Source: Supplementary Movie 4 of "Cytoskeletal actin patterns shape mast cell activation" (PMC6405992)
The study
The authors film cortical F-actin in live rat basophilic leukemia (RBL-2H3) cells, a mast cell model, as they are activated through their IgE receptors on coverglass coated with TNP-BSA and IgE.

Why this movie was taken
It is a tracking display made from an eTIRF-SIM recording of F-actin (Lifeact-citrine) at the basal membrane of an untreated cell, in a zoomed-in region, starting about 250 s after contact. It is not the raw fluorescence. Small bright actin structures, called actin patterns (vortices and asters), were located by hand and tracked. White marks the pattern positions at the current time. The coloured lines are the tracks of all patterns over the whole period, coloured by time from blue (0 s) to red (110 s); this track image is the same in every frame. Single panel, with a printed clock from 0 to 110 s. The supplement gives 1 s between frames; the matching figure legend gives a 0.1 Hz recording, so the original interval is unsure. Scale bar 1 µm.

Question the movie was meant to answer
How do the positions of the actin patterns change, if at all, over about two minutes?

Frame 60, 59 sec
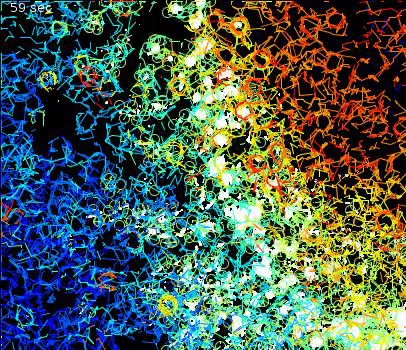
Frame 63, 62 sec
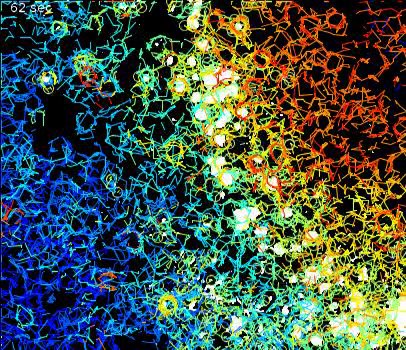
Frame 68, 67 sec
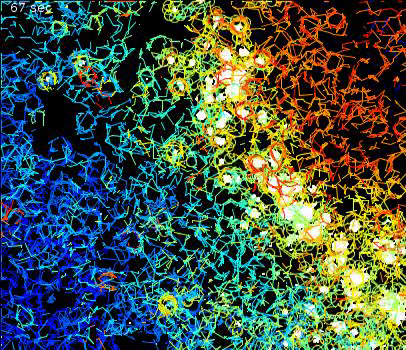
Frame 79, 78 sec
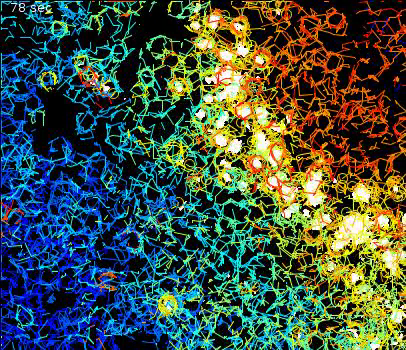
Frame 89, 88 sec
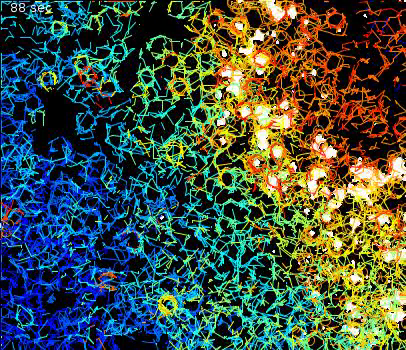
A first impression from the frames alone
The lower-flank cortex empties and then refills behind the front, a second local pulse within about 25 s. Seen: a dense patch fills at about 59-62 s, is mostly gone by about 71 s and stays sparse in the 72-81 s frames. A crowded patch is then back near the same edge at 84-88 s, after the main band has moved up the far side, and it is largely gone by 94-95 s. The notes record the first loss and the final loss but do not discuss the refill. A return this early is hard to fit with one uniform refractory period, since the far corner took about 85-90 s. Inference: either refractoriness is short here, or a separate wave entered from outside the field.

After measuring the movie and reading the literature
Faded actin spots briefly return behind the front
In one corner of one tracked mast cell, markers of bright actin spots faded almost completely and then came back for about eight frames at mostly the same places, but the movie cannot show whether the actin itself pulsed twice, and how long the gap lasted in seconds is uncertain.

The test that would decide this, raw Lifeact intensity in the corner over frames 55-95, could not be run: I could not match this field to the movies I opened, and no raw panel samples the refill.

When mast cells rebuild their basal actin, a band of bright spots (vortices and asters) travels across the cell. This movie marks those spots in white. The first reader noticed a corner that filled, emptied and filled again.

In one corner of this one movie the double peak is there. Marked area was 11-14% at frames 59-67, about 5% through 78, 1.1% at 83, 7-8% at 88-91 and near zero by 95. It survives four thresholds, and blocks away from the front and this corner hardly change. The near-empty stretch is short, about frames 80-84, and later than the reader stated.

What returns is largely what was there before: 344 of 402 refilled pixels had been marked in the first fill. Of eight refilled spots, three had been almost dark since 68 and five had only dipped. This favours fixed sites in the band's tail lighting again, at about 45%.

Several measurements speak against that. Spots were localised by hand. The display has field-wide bursts at frames 41-44, 59-62 and 90-93, and 76 of 305 active tiles show two or more peaks, many at the first two bursts. Track colours for the refill time are scarce in the corner. The refill also begins nearer the field edge: the share within 25 px falls unevenly from 0.66 at frame 84 to 0.37 at 90. So a picking change (30%) and a wave from outside the field (25%) both stand. One raw panel in Fig. 2g, with a front like frames 76-83, has a sparse corner, which supports the gap by eye.

The refractory argument does not hold: two visits to a far corner do not define a refractory time (inference). The clock is also unsafe. The front moves about 115 nm per frame, 115 nm/s at 1 s or 11.5 nm/s at 10 s; the main text gives reassembly 12±4 nm/s, the supplement 115±35 nm/s. "25 s" may be 250 s.

The paper does not mention the return, though Fig. 2h at 90 s shows the patch. Recurrent puncta at fixed loci are already known in RBL-2H3 cells (PMC11378572). What would be new is a single return behind a reassembly front. Two raw intensity peaks at the eight sites would confirm it; steady intensity through frames 80-84 would make it a picking gap.

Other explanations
(1) Picking, threshold or display change, about 30%. For: patterns were localised manually; field-wide bursts at frames 41-44, 59-62, 90-93; 76 of 305 tiles double-peaked; only about 2.5% of coloured track pixels in this corner have colour index above 80, and 0.5% above 85, against about 21% above 80 in the block just above, although refill whites should map to about 77-83. Overdrawing, or colouring by track start, could also explain that. Against: the refill starts before the 90-93 burst and is local. (2) A separate wave entering from outside the field, about 25%, raised from my first filing. For: the corner lies at the field edge; the share of white within 25 px of the right edge is 0.66 at frame 84, 0.47 at 86, 0.54 at 88, 0.37 at 90, and median x goes 391, 365.5, 383, 358, a weak and uneven inward shift. I first wrote that there was no sweep; the numbers do not support that. Against: residual marks at the edge in the gap (0.29-0.39 at four edge-side spots bar one at 0.14) would also give it, and the same sites are reused. The field cannot be widened, so this is not excluded. (3) Drift or focus loss: unlikely, as the 'right' block above falls smoothly through 80-92 without a return.

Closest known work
Nearest: PMC11378572 (opened, passages): in RBL-2H3 cells Arp3 puncta go through recurrent assembly and disassembly at loci that do not move, asynchronous between places; Lifeact puncta co-localise; it cites fastest cycles of 8-10 s and gives 67.9±13.4 and 39.3±9 s after cytochalasin pretreatment and 3 or 24 h release. Same: recurring actin-linked puncta at fixed loci, same cell line. Differs, and all that would be left as new: one return at marked vortex/aster sites behind a reassembly front, seen once in a display. PMC5762918 (opened, passages): travelling cortical waves with local oscillation in immune cells; not vortices or asters. PMC5316839 (opened, one passage): HeLa vortices, stars, asters, same group; Arp2/3 residence at asters 20±10 s; no return at a site in the passage found. PMC12380181 (search abstract only): review of actin waves.

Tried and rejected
Template matching of the white mask to Movies S5 and S1 to recover raw Lifeact: no consistent match (single-frame scores up to 0.60 but at inconsistent times and border positions; multi-frame scores 0.14 or less), no positive control, so a match is not excluded; a first attempt returned nothing. New sites in the refill: rejected by overlap. Entry from outside: not rejected; weak inward shift. Track colour as an independent clock: r 0.97 with marking time over 317 tiles, and it speaks against strong tracked activity at the refill time here. A raw panel for frames 85-92: none in Fig. 2g. Other movies of the paper were not opened.

